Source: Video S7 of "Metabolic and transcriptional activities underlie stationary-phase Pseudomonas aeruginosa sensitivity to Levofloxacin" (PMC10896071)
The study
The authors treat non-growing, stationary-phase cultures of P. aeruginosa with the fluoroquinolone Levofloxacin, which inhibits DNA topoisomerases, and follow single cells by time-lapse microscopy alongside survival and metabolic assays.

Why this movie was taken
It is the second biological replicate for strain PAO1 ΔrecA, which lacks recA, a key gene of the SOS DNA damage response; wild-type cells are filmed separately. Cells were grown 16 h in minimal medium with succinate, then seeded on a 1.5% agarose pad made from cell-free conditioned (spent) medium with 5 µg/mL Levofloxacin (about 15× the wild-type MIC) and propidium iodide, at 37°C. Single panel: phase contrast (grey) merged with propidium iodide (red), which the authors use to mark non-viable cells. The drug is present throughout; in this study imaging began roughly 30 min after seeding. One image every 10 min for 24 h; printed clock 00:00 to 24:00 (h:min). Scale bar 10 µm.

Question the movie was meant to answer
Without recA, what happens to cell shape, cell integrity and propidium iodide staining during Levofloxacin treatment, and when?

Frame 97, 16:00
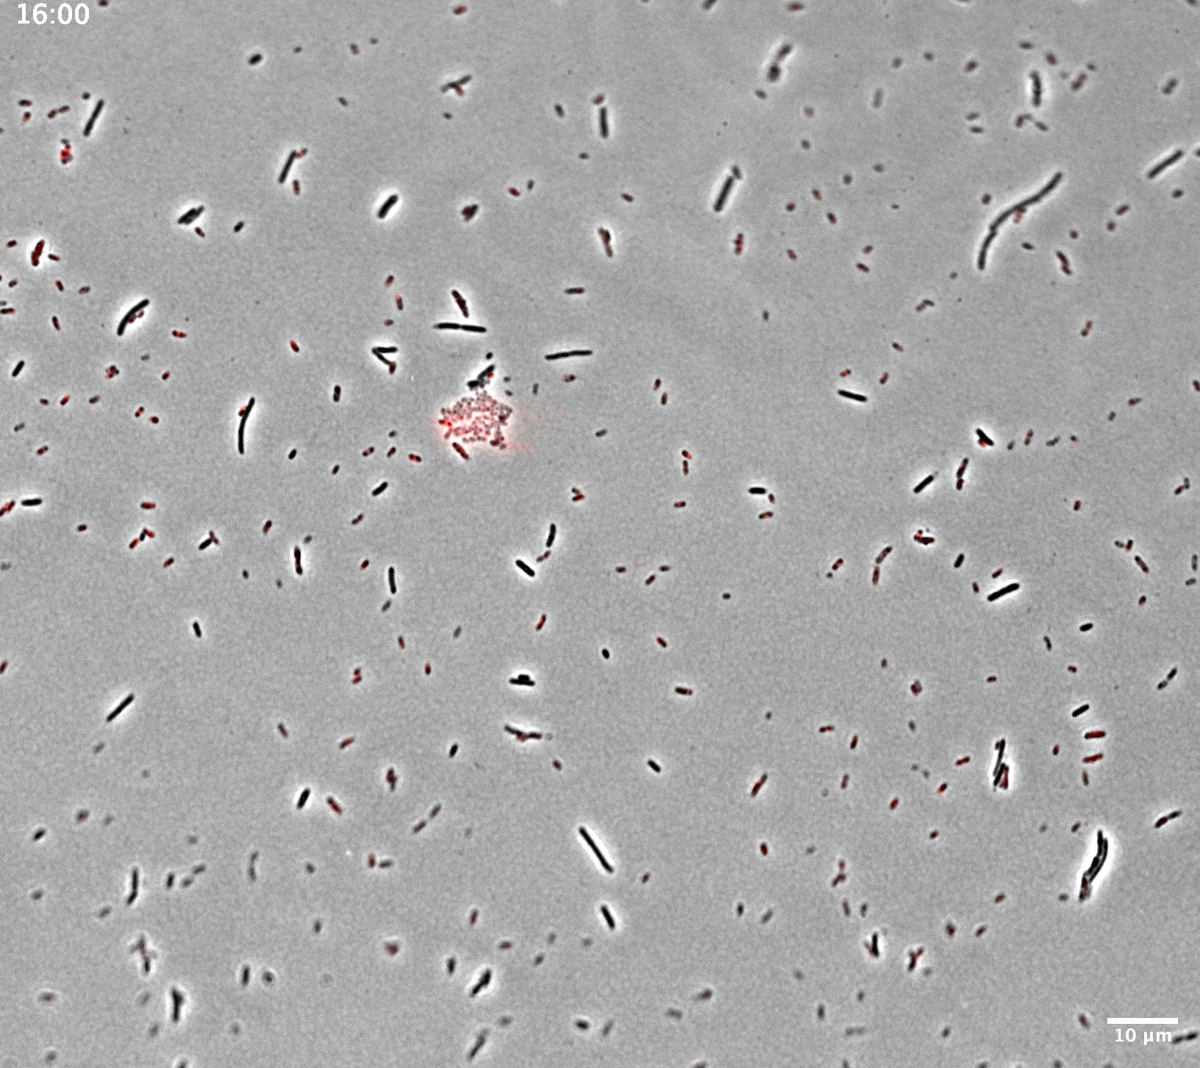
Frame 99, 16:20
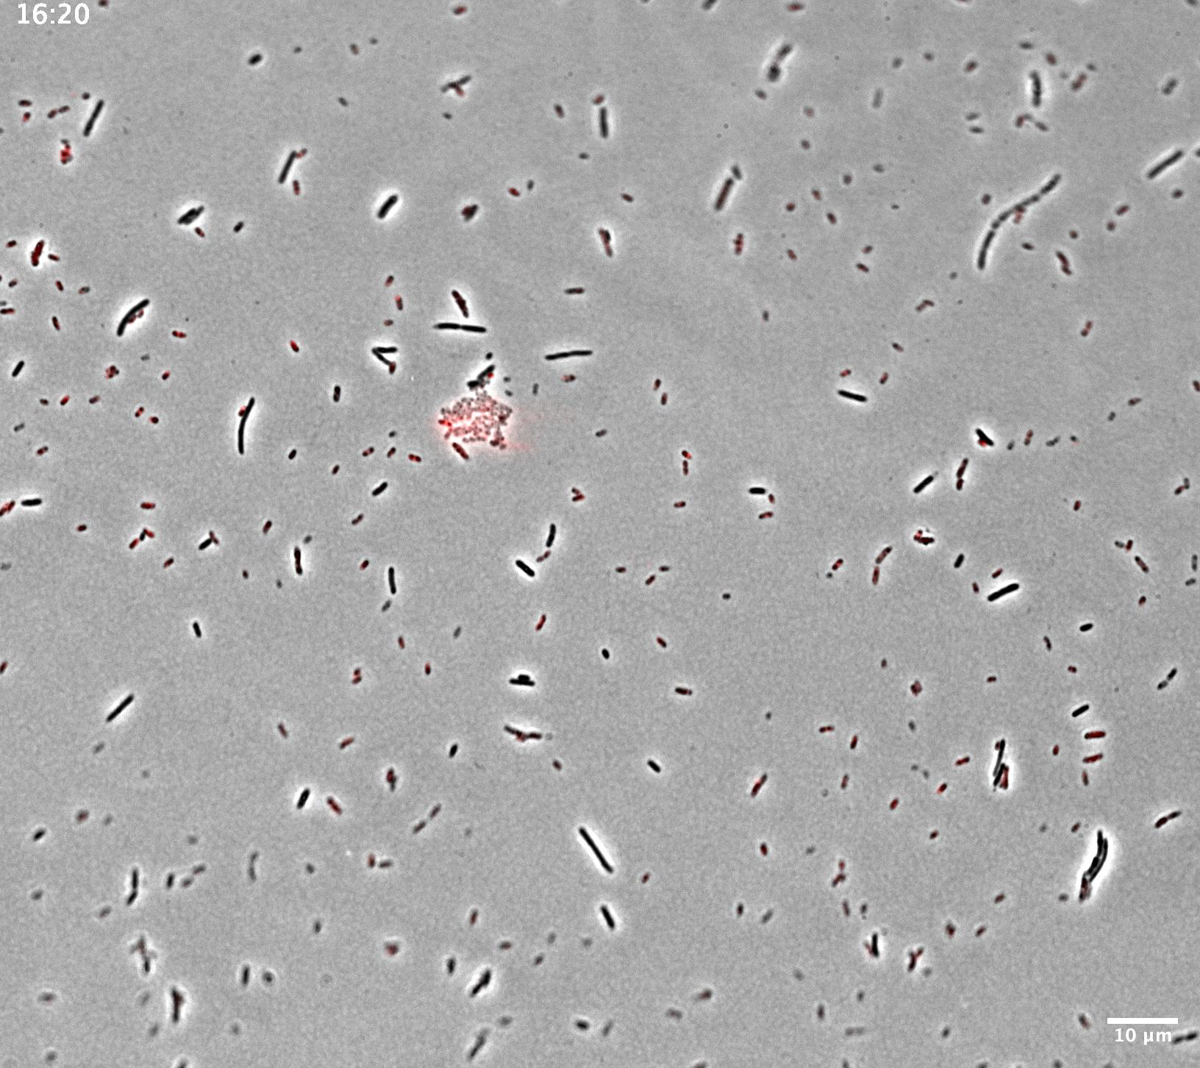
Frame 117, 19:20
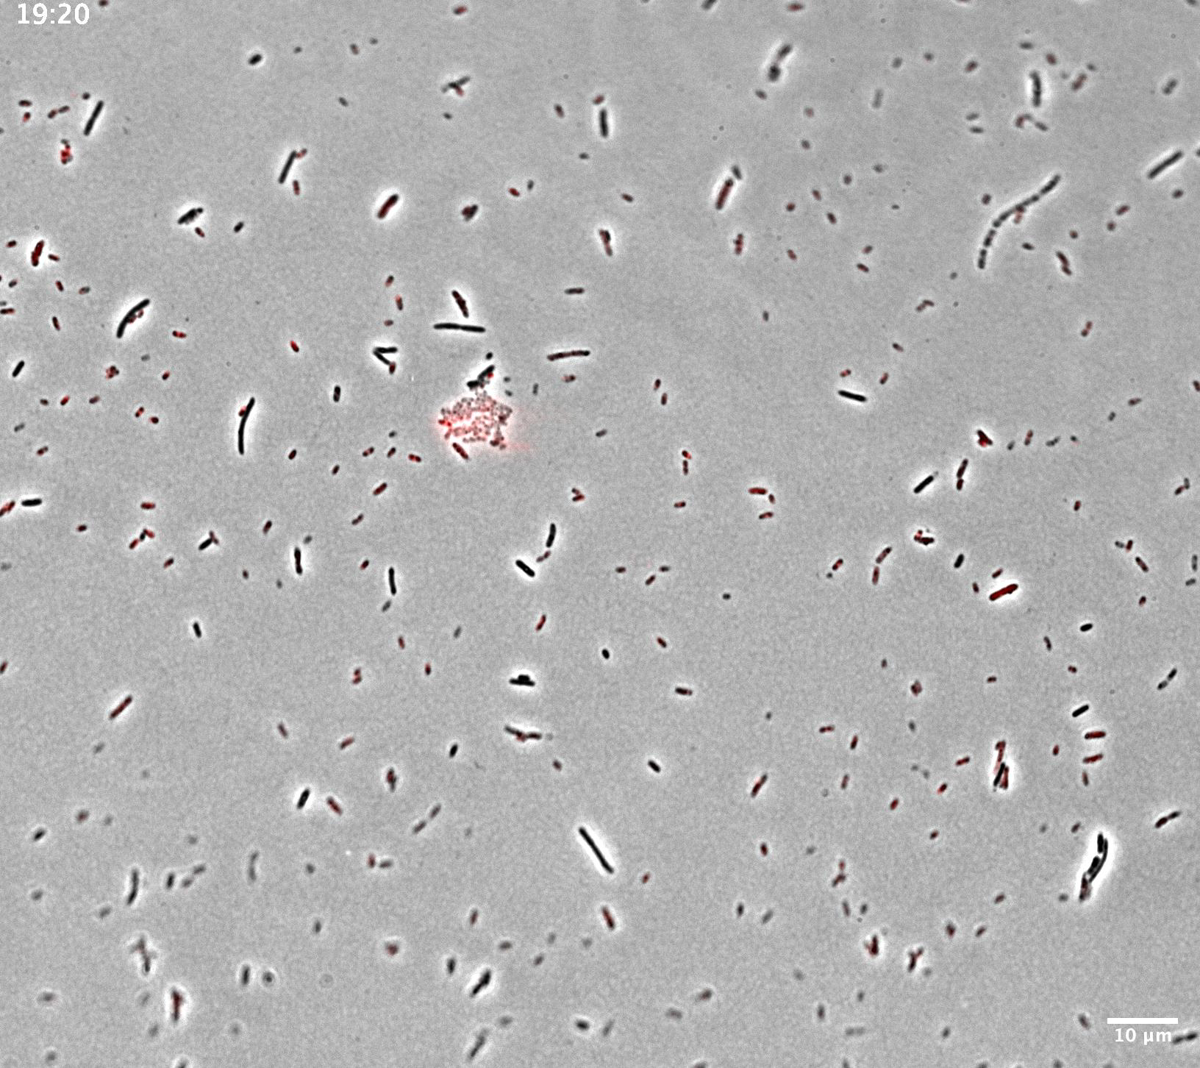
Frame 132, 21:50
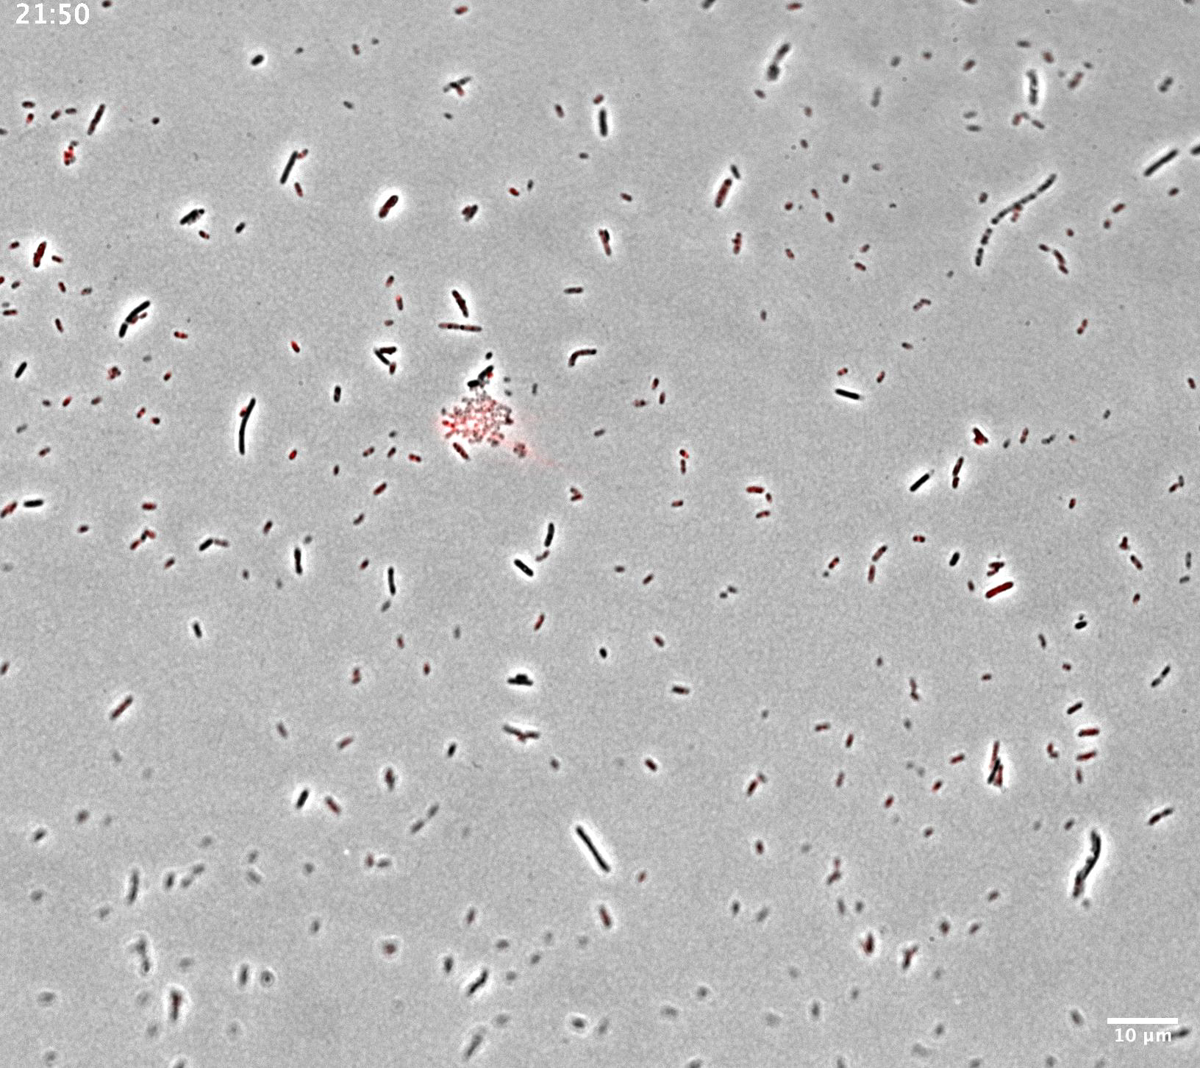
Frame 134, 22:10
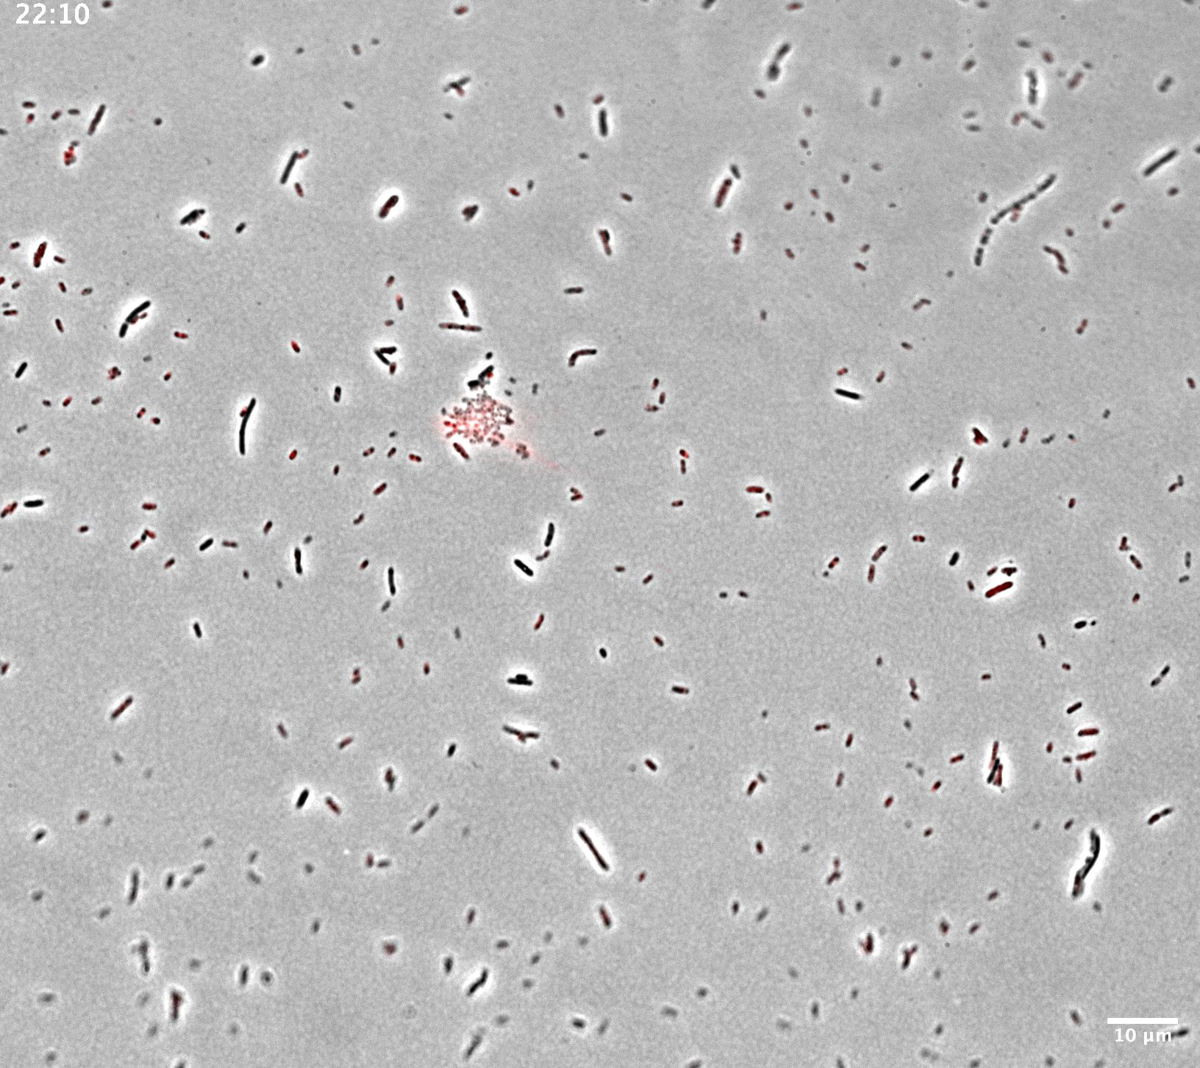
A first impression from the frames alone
The longest filament collapses into segments with little or no propidium iodide signal. Frames: this filament pales and breaks into dark blocks from about 16:10 (upper part) and 17:30 (lower part). It shows no clear propidium iodide signal through 24:00. The thick rod right of centre stains brightly along its whole length from 16:40 and stays bright for hours. The cell expected to hold the most DNA therefore stains least when it fails. Established knowledge: recA mutants of E. coli degrade their chromosomes extensively after double-strand breaks because RecBCD is not restrained ('reckless' degradation). Inference: the filament may have destroyed most of its DNA while its envelope stayed closed, so membrane failure left little for the dye to bind. Death without stain would then be a specific effect of losing recA, and propidium iodide would undercount death more in this mutant than in wild type. An alternative is that the inner membrane never opened and the cytoplasm only condensed.

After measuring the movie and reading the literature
Longest filament collapses and barely stains
A very long antibiotic-treated bacterium lacking recA collapses into dark blocks with almost no death-dye signal; wild-type cells can also collapse unstained, so the missing stain needs no special effect of losing recA, but why the dye is missing was not tested.

The decisive tests cannot be run on these movies: there is no DNA marker, no cytoplasmic marker and no recB mutant. What can be asked is whether the collapse is real, whether it is unstained, and whether wild type does it too.

Without recA, stationary P. aeruginosa still elongate in Levofloxacin. The longest cell here grows into a notched filament and fails in two steps. Above the notch, phase density drops and dark blocks appear between frames 97 and 99 (16:00-16:20). Below it the same happens at frame 106 (17:30), so the parts are probably separate compartments (inference).

The collapse and the low stain are confirmed for this one filament, with a correction. The upper part stays at red 0.2 or less (0.5 in the strip by the notch). The lower part does stain briefly: 0.0 to 5.5 at collapse, near 1 within 90 minutes, zero from frame 125. The thick rod jumps to 64 and stays near 56 while keeping its phase density. The two cells failed in different ways, so their brightness does not compare DNA content.

The claim of a recA-specific effect is not supported. In wild-type PAO1 replicate 1, 13 of the 16 lowest-stain paling calls I could view are real unstained collapses. One traced wild-type filament closely matches this one, with red of 4.5-4.9 for two frames, then about 1, and a chain of dark blocks left. Among three traced long ΔrecA filaments that collapsed, one reached red 13.5.

Several results cut the other way. The other two ΔrecA filaments had little or no stain, one reading 0.0 in every sampled frame. Most wild-type collapses leave smooth ghosts, not blocks. In wild-type replicate 2 only 1 of 14 paling calls was unstained. The detector missed the target filament, so its ΔrecA counts (18 of 20 and 13 of 14 failures strongly stained) are biased towards stained cells. Rates cannot be compared between genotypes.

Leakage at lysis is the simplest reading: dye enters and DNA leaves or disperses. DNA loss before rupture, a closed inner membrane in the upper part, and a display floor hiding faint stain all remain possible, although a stained cell touching the filament stays visible.

The paper partly covers this. Fig. 2A shows a wild-type filament in blocks with faint pink, and lysis is scored apart from propidium iodide, which weakens the undercounting claim. DNA release on lysis is known (PMC4834629), but as an explosive, recA-dependent event. What is left is one quiet, weakly stained collapse without recA.

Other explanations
1. recA-specific chromosome destruction ('reckless' degradation), about 8%. Test needed: stain or DNA content at failure by genotype; only roughly possible here, as a valid ΔrecA rate of unstained collapse could not be obtained. FOR: established in E. coli; of 3 traced long ΔrecA filaments that collapsed, 2 had little or no stain (target; rep 1 edge filament). AGAINST: wild type collapses unstained too (13 of 16 checked); the third ΔrecA filament, 17 µm, reached red 13.5; most automated ΔrecA failures stain above 8 (18 of 20 here, 13 of 14 in rep 1), although these calls miss the two unstained filaments and are therefore biased towards stained cells.
2. DNA loss before rupture in either genotype, about 12%. Not excluded.
3. Inner membrane never opened and the cytoplasm only condensed, about 12%, upper part only. FOR: no stain and little contrast lost. AGAINST: the lower part stains while making the same blocks; no reversal by f145.
4. Focus, clipping or compression hides weak stain, about 8% as the whole explanation, probably contributory. AGAINST: the touching stained cell stays visible.

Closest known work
Nearest: PMC10896071 (source, opened in part). Same: a wild-type filament in dark blocks with faint stain (Fig. 2A), and lysis scored apart from PI. New here: the timing and weak transient stain of one ΔrecA filament, and a traced wild-type match.
PMC4834629 (opened in passages): P. aeruginosa cells round up, explode and release DNA; ciprofloxacin induces this through RecA and Lys. Same: DNA leaves on lysis. Differs: explosive and recA-dependent, whereas this filament stays rod-shaped without recA.
PMC10051365 (opened in passages): E. coli recombination mutants form DNA-less cells after breaks, suppressed by recB. Differs: other species, no PI test in the passages read.
PMC4337318 (search abstract only): limits of SYTO9/PI assays in P. aeruginosa and S. aureus.
PMC12838390 (search abstract only): later work on Levofloxacin breaks in stationary P. aeruginosa.
PMC5007472 (search abstract only): time-resolved PI in single bacteria.

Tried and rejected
A first event search at fixed positions was swamped by drift and moving cells and was discarded. A second timed out. A lighter one ran: paling calls with red <2 / 2-8 / >8 were 1/1/0 in this movie, 0/1/4 in ΔrecA rep 1, 41/13/9 in WT rep 1 and 1/6/7 in WT rep 2; calls stained without paling were 18, 9, 7 and 6.
It FAILED its positive control here: it missed the target filament and the unstained edge filament in rep 1, though it found the 17 µm rep 1 filament. Both paling calls in this movie are errors by eye. In WT rep 1, 3 of the 16 calls shown are doubtful or moved cells; the other calls there, and all in WT rep 2, were not viewed. No genotype rate is therefore claimed.
Wild-type cultures had SytoxBlue during pregrowth and PAO1 ΔrecA did not (supplement captions). Red display scale differs between movies, so absolute red was not compared across them.

